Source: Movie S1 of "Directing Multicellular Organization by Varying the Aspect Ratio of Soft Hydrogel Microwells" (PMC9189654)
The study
The authors mould hydrogels of different stiffness into arrays of tiny wells, seed human umbilical vein endothelial cells (HUVECs) on them, and ask how substrate stiffness and 3D well shape affect where the cells settle, with no protein patterning.

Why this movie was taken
It is the basic live comparison of the two stiffnesses. Top panel: stiff 35 kPa hydrogel; bottom panel: soft 2 kPa hydrogel. The round outlines are the microwells, in a hexagonal array; the paper's standard wells are 80 µm wide and about 25 µm deep, in gelatin for most experiments. No drug treatment is stated. The image is greyscale transmitted light without a fluorescent marker (probably phase contrast, 10x objective; not stated for this movie). Seeding density is not stated for this movie. The printed clock (h:m) runs from 00:30 to 20:10, about 20 min per frame over 60 frames; it probably counts from around seeding, but this is not stated. Scale bar 100 µm.

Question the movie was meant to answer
How do the cells move and where are they located in the microwells over time, and does this differ between the two stiffnesses?

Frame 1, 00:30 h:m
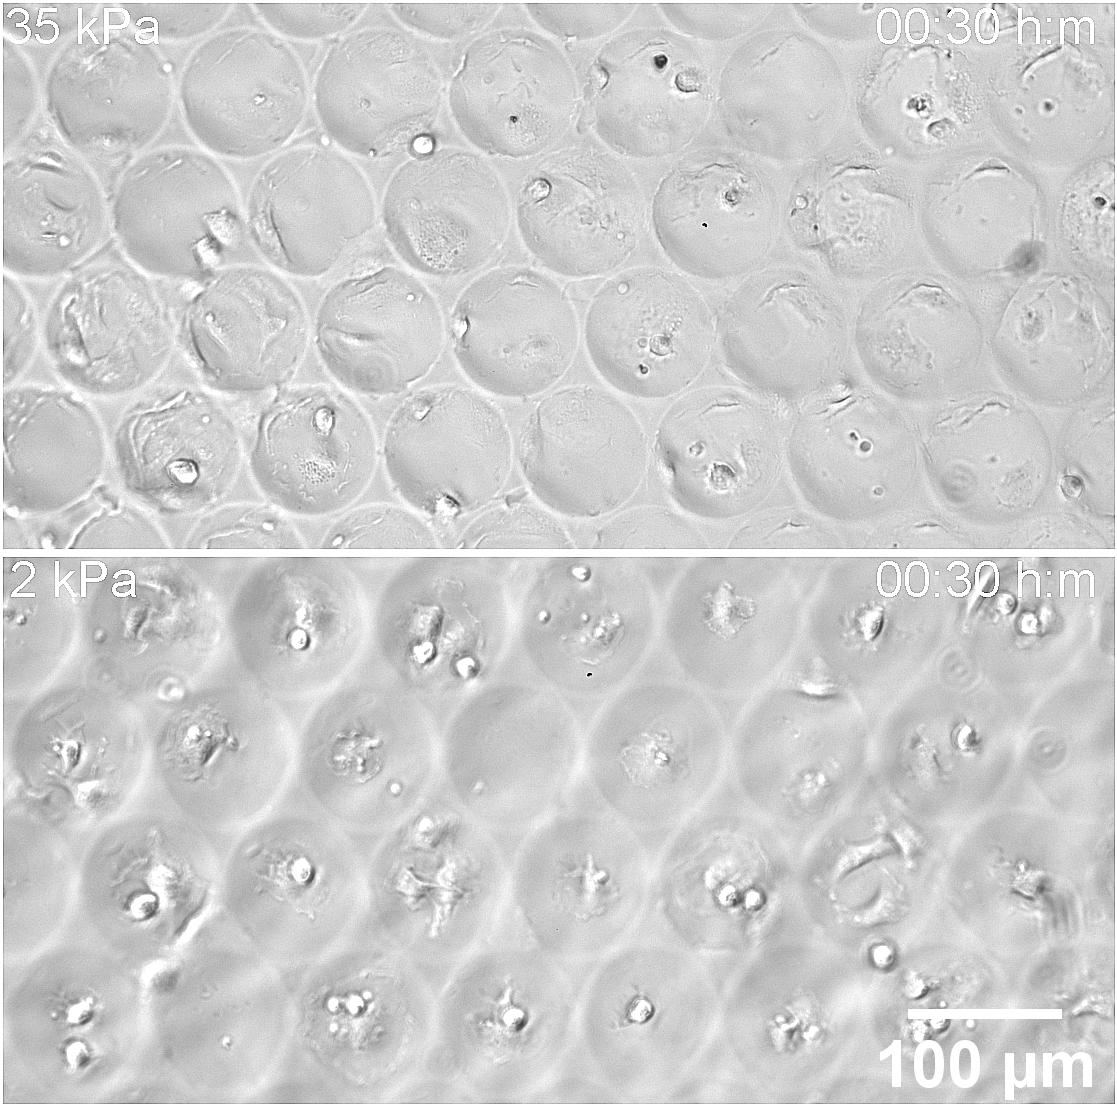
Human umbilical vein endothelial cells normally line a vessel as a flat sheet. Here they must find a place on a moulded gel of cup-shaped wells, each wide enough for a few spread cells. From other work, endothelial cells grip gelatin through integrins, push out lamellipodia by actin polymerisation and pull on their adhesions with actomyosin. A stiff gel resists that pull; flat HUVEC sheets exert higher traction stress on 35 kPa than on 3 kPa gels, yet deform the softer gel more [PMC6890669]. With no protein pattern to guide them, the experiment asks whether stiffness and wall curvature alone decide where they settle.

The two populations already differ. On 35 kPa, many cells are flattened so thin that only granular bodies and fine edges reveal them; a few remain round. Similar curved lines recur at the same side of many wells and are probably gel creases rather than cells. On 2 kPa, most cells sit near the well centres as compact, thick bodies with short, ruffled protrusions, several touching or clumped, beside round, refractile cells that are unspread, or perhaps dying. Gravity probably gathered cells at the well bottoms. Such spreading would be fast for 30 minutes, so attachment may predate the clock. The softer gel's rims are out of focus, so thin cells there could be missed.

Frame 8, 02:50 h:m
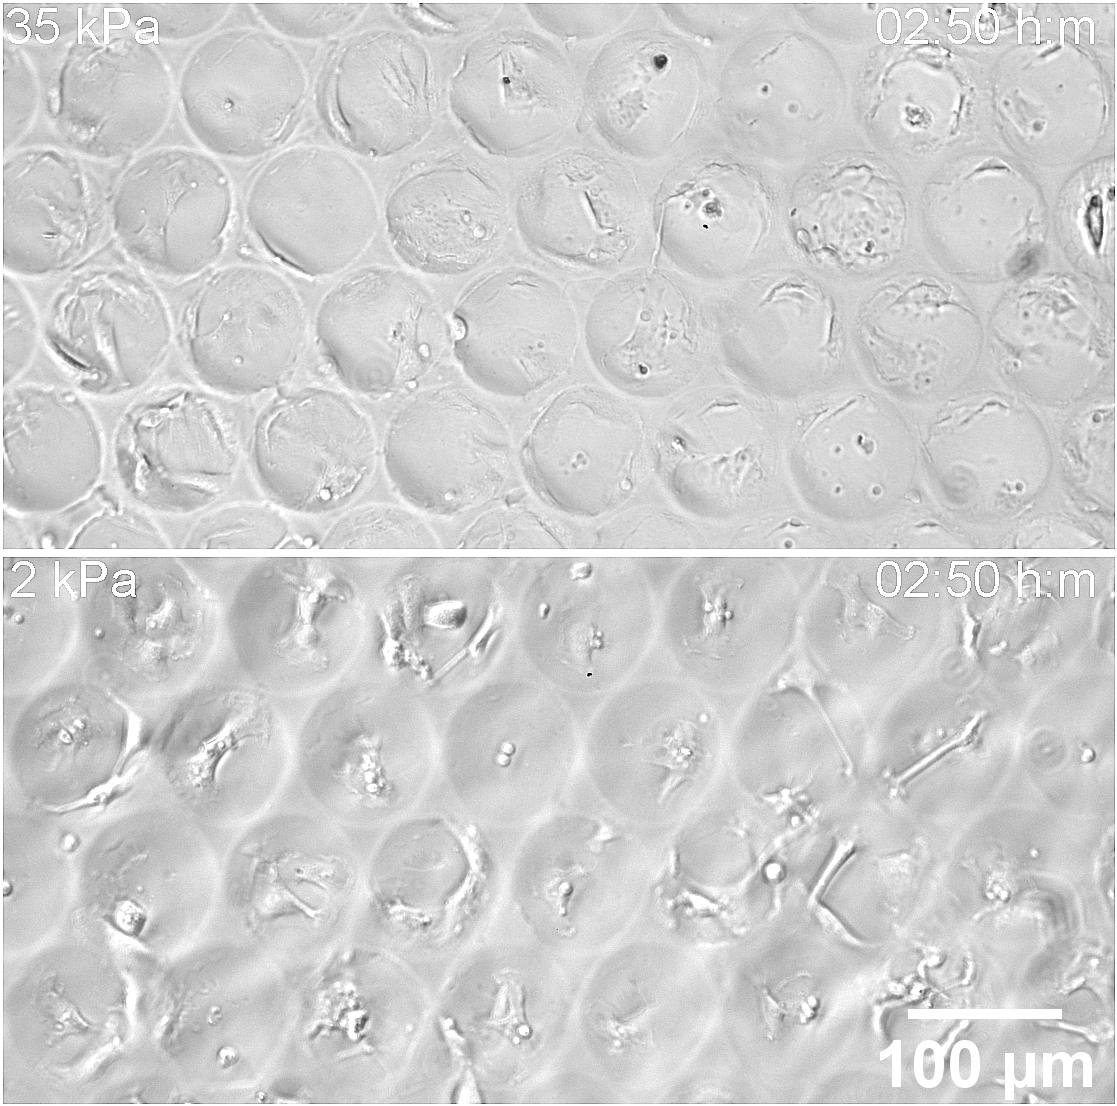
On 2 kPa, the endothelial cells are leaving the compact state and beginning to pull themselves taut across the wells. Cells gathered at the centres have lengthened, and some now lie as arcs along the wall; one central group rearranged into such an arc within about two hours. Others are narrow, straight bodies or processes, apparently strung between separate points on the wall or rim. That straightness suggests actomyosin tension between a few strong anchors, possibly lifting the cell off the concave floor, though focus cannot prove this.

Several round cells disappeared as spread cells took their place, so many were probably late spreaders rather than dying. Two round bodies only about 9 µm wide entered an empty well by 00:50 and had come together near its bottom by 01:10. They have not spread, and are probably dead cells or fragments gathered there by gravity.

On 35 kPa, fewer round cells remain and the flattened cells keep shifting within their wells. A few also pull into straight strands by 02:50, so bridging is not special to the soft gel; what differs so far is how compactly cells sat at the floor.

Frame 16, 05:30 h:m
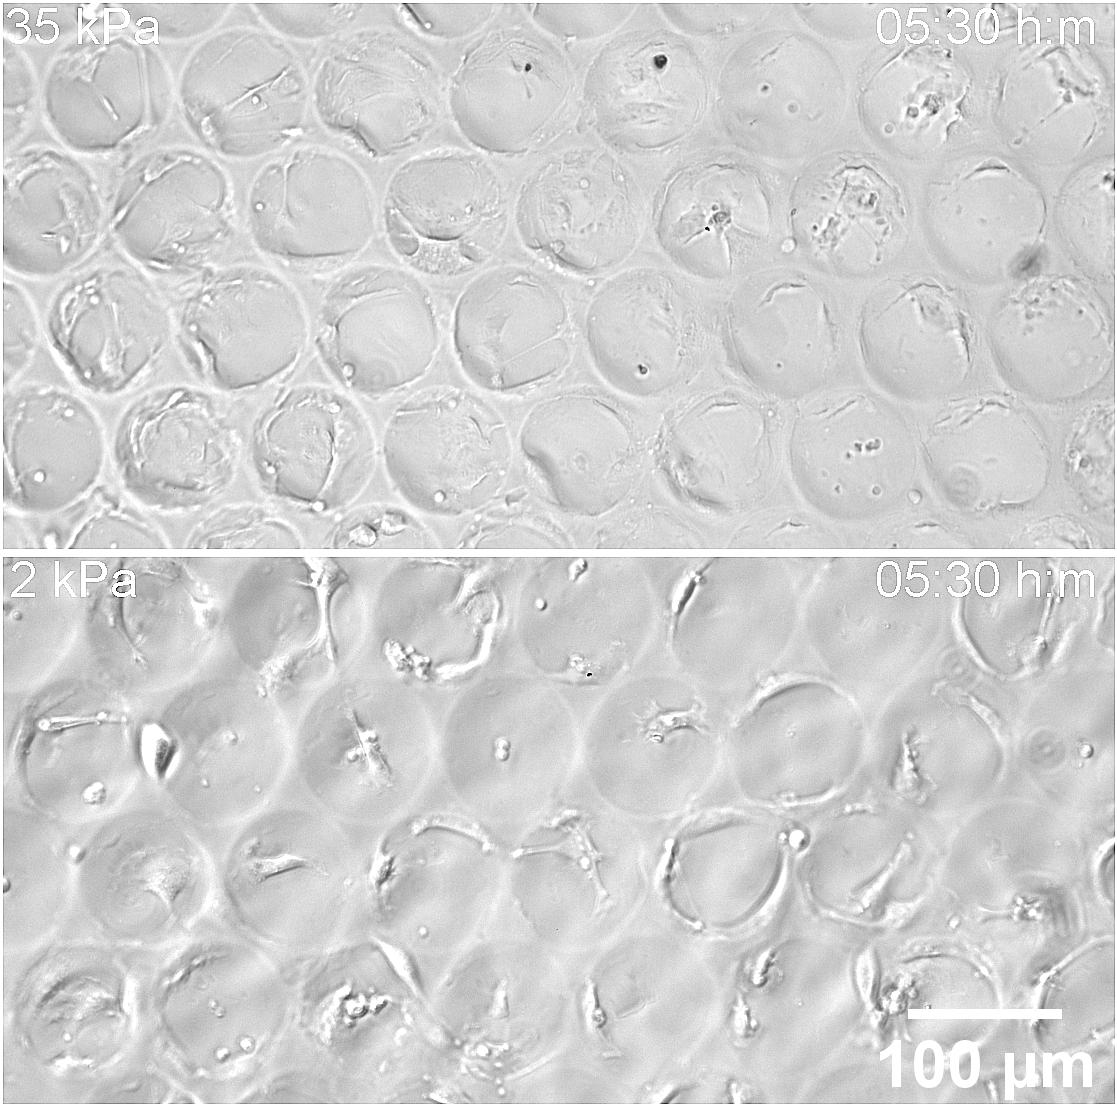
On 2 kPa, the endothelial cells are moving outward from the well floors, and several wells now have crescents or near-complete rings of cells along the wall with an open centre. Some straight bridges look like transitional states: one central cell stretched into a branched strut, gathered at one side within about an hour, and is now a compact, bright body on the ridge beside its well. It may have recoiled when an anchor let go, or be rounding up for mitosis. Division is plausible this early: in another well a spread cell that had contracted by 02:50 became two adjoining rounded bodies at 03:10 and was flat again by 03:30. The wall is not a trap, because another well's cell material formed an arc along it, then reappeared as a tailed cell nearer the centre. Some cells stay central.

On 35 kPa, thin cells also shift, and straight strands cross several wells. One cell rounded against a wall at 04:30 and had flattened by 04:50, and a rounded pair lies in a well at 05:30, so cells probably divide there too. The arcs that never move, present in roughly half the wells, are probably gel creases.

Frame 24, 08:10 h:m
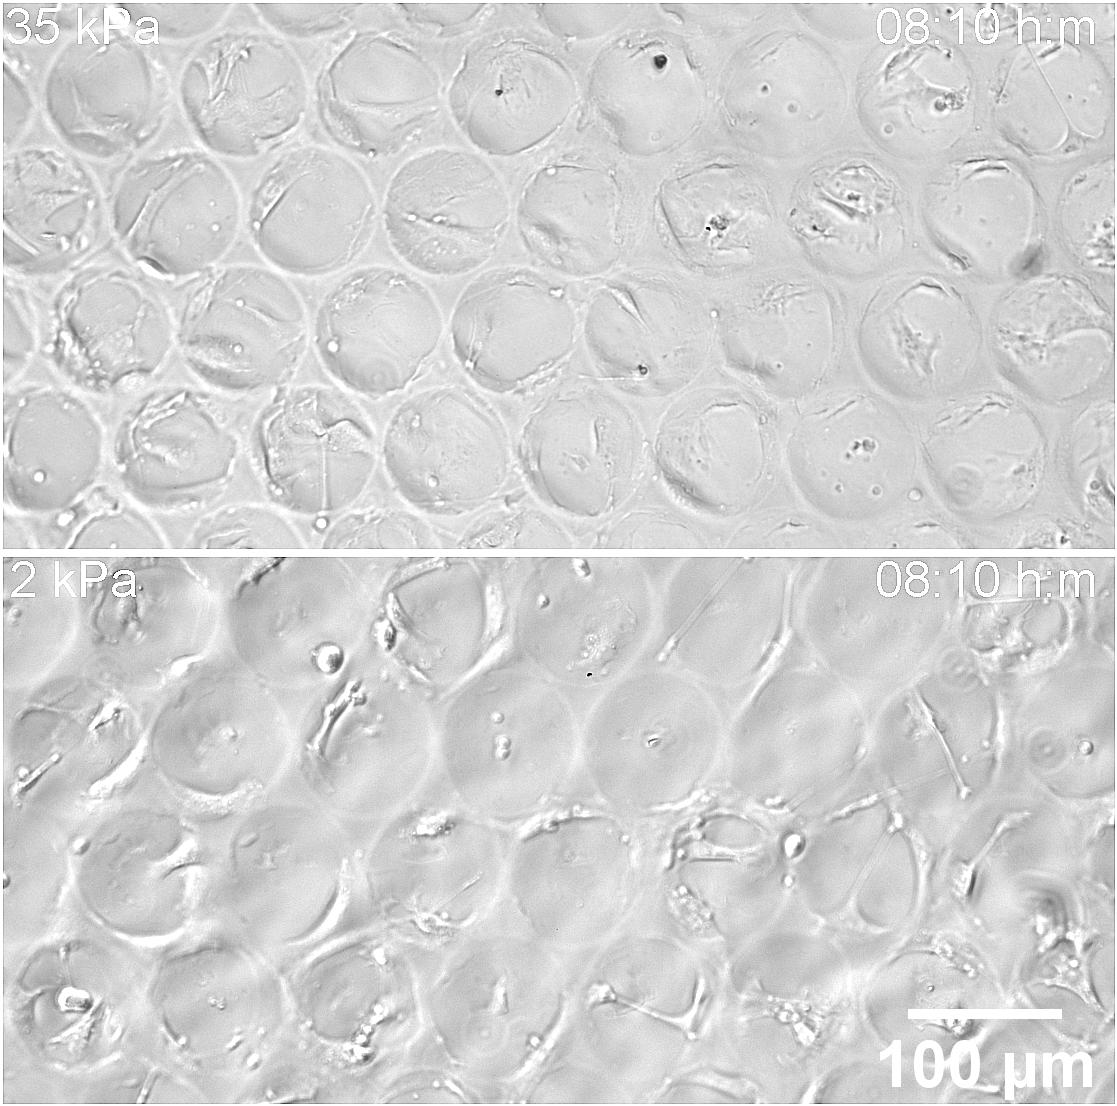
On 2 kPa, the endothelial cells divide on the ridges while continuing to leave the well floors. The compact, bright cell on the ridge became two-lobed by 06:30 and spread as two adjoining bodies by 06:50, so it was most likely rounded for mitosis. By 08:10, two flattened cells, probably its daughters, lie along the rims of adjacent wells. The ridge can therefore support division and respreading. Another round cell has appeared on a nearby ridge and may be entering mitosis, though detachment would look similar.

Other cells leave the floors by extending a long process and then shifting the body: one central cell stretched toward the far wall, and by 08:10 its well was nearly clear, with an arc along that side. About half of the soft wells now have no moving cell material on the floor, although most did earlier. Rings also break up, so wall and rim positions are favoured but still exchanged.

On 35 kPa, flat cells keep remodelling within wells, straight strands appear and vanish, and about two thirds of the floors stay active. No comparable clearing is under way there.

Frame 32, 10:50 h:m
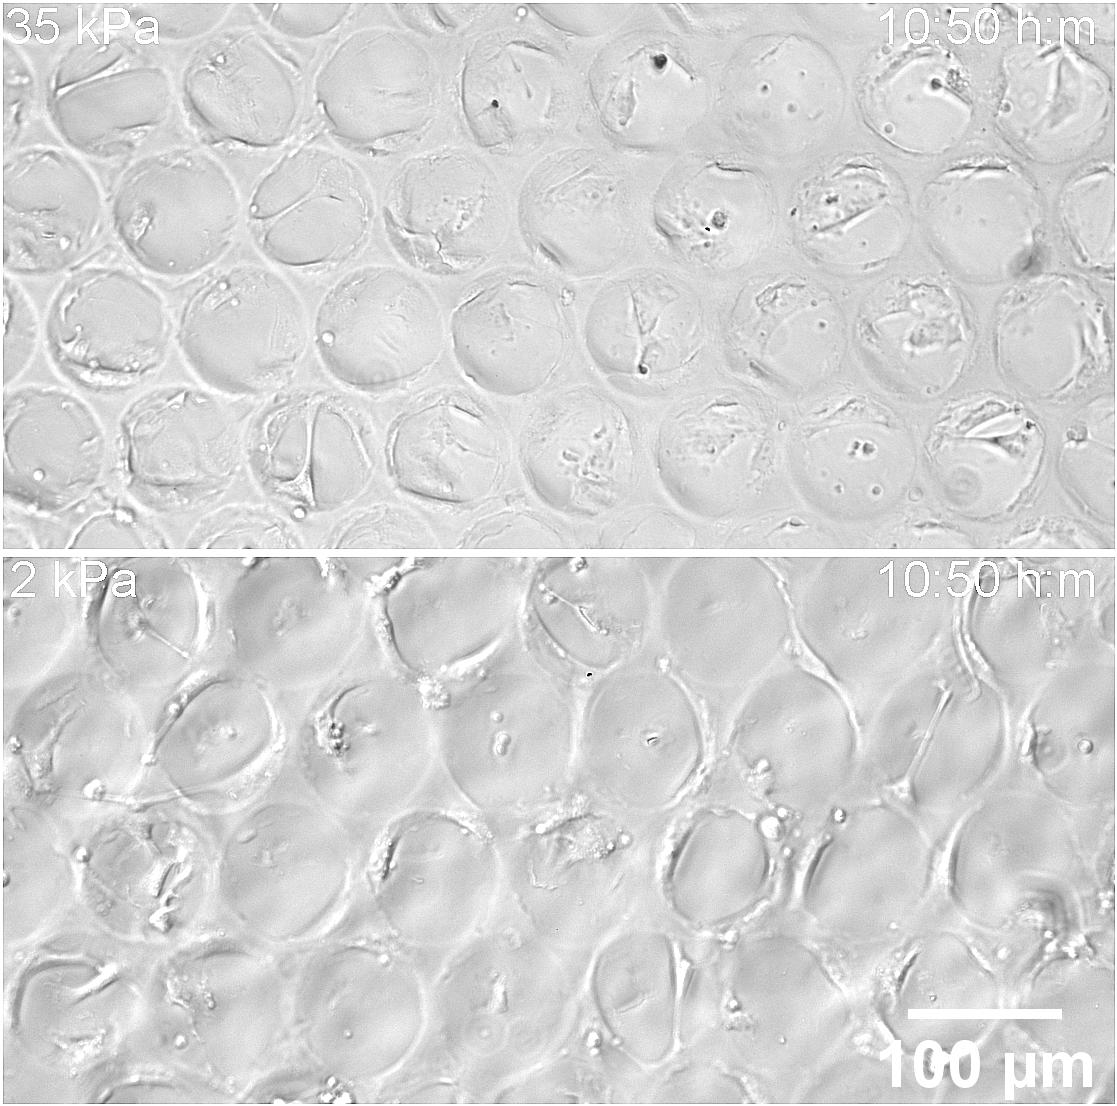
On 2 kPa, the endothelial cells increasingly use the ridges as shared tracks, with elongated bodies and processes now running along the rims of two or three neighbouring wells. The floors are at their emptiest: between 08:30 and 10:10 only about a third held moving cell material. Around one well, a single arc became a near-complete ring by 10:30, while a long process reached along the adjoining ridge. Cells are probably aligning on the curved edge and pulling between adhesions there. The round cell beside an upper well elongated by 08:30 and had given way to flatter bodies by 09:10, which favours division over detachment. Another cell, compact on a rim from 08:30 to 09:30, became two blebbing lobes at 09:50 and flatter bodies by 10:10; cell material, probably the daughters, then refilled the well below. New straight bridges also still form.

On 35 kPa, round cells also appeared on ridges and upper walls between 08:50 and 10:30, several as touching pairs, and one pair lay within a well at 08:50. They soon vanished, probably through division and respreading. Very thin cells may therefore occupy those ridges too. Others still span wells as strands, some branched, and most floors remain occupied.

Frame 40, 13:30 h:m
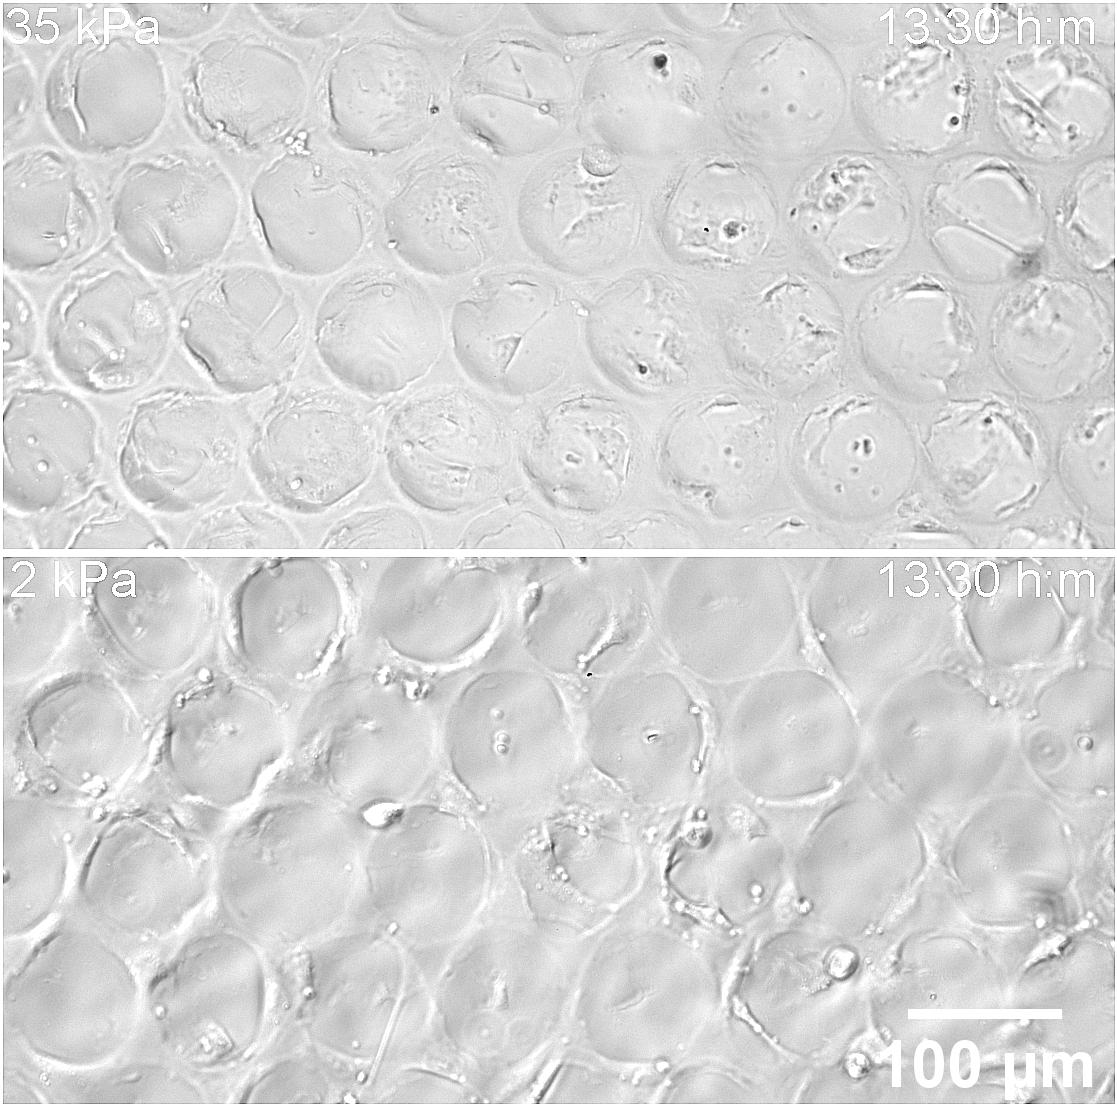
On 2 kPa, the endothelial cells hold the rims: several wells that held cells on their floors now have open centres, bordered by arcs shared with neighbouring wells. One granular cell, long resident in its well, left the wall for the ridge above by 11:50, after a neighbour's arc had reached it at 11:30; contact may have helped it out. A crescent that lined another wall until 12:30 had contracted by 13:10 into a compact, bright body on the ridge with a trailing process. It may be retracting or rounding for mitosis. Near another rim, a spindle-shaped cell rounded at 12:10, became two round bodies by 12:30 and had flattened by 12:50, most likely a division. Most earlier bridges are gone, suggesting that wall-spanning is transient, though a new one has formed. One earlier ring has broken into irregular bodies.

On 35 kPa, one cell rounded within a well at 11:50 and was two bodies by 12:10, and another rounded within a well at 12:50, so probable divisions are not confined to ridges. Flat cells keep occupying floors there, and a nearly clear well is now crossed by a taut strand. The difference is therefore probably in where cells stay, rather than whether they move.

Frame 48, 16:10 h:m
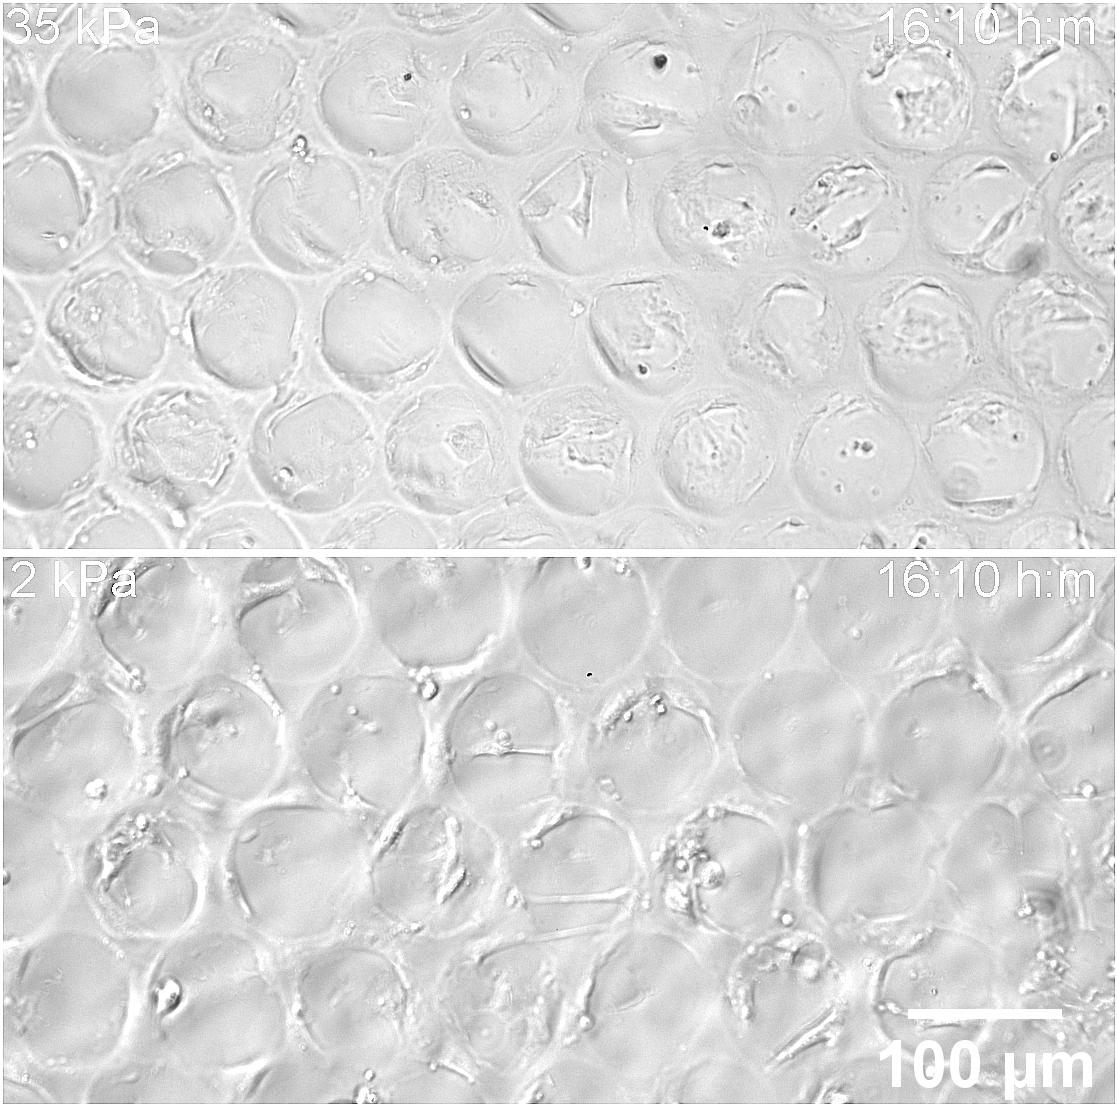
On 2 kPa, the endothelial cells still favour ridges, and division continues there. The compact ridge cell was round at 13:50, two bodies by 14:10 and granular, spreading bodies by 14:30; this favours mitosis over simple retraction. By 16:10 two elongated bodies, possibly its daughters, lie within the well below, so rim residence need not be permanent. On another rim a spindle-shaped cell became a round pair at 15:30 and had flattened by 15:50. Elsewhere, cells form smooth, tapered bands that meet where ridges join, and several open wells look straight-sided or pointed. One narrowed by a few micrometres between two bands at 14:30, while marks on its floor stayed in place, and was round again by 15:30. Actomyosin tension may be drawing the soft rim inward, although overlying cells could give the same outline. Bridging also resumes: one well that regained a ring by 14:50 is now crossed by parallel strands, and a taut process passes the small round pair.

On 35 kPa, round cells appeared on a ridge until 14:50 and within a well from 14:50, the latter gone by 15:50, probably divisions. Some floors there have cleared as strands gave way to wall arcs, so clearing is not exclusive to the soft gel. Many other wells retain spread cells.

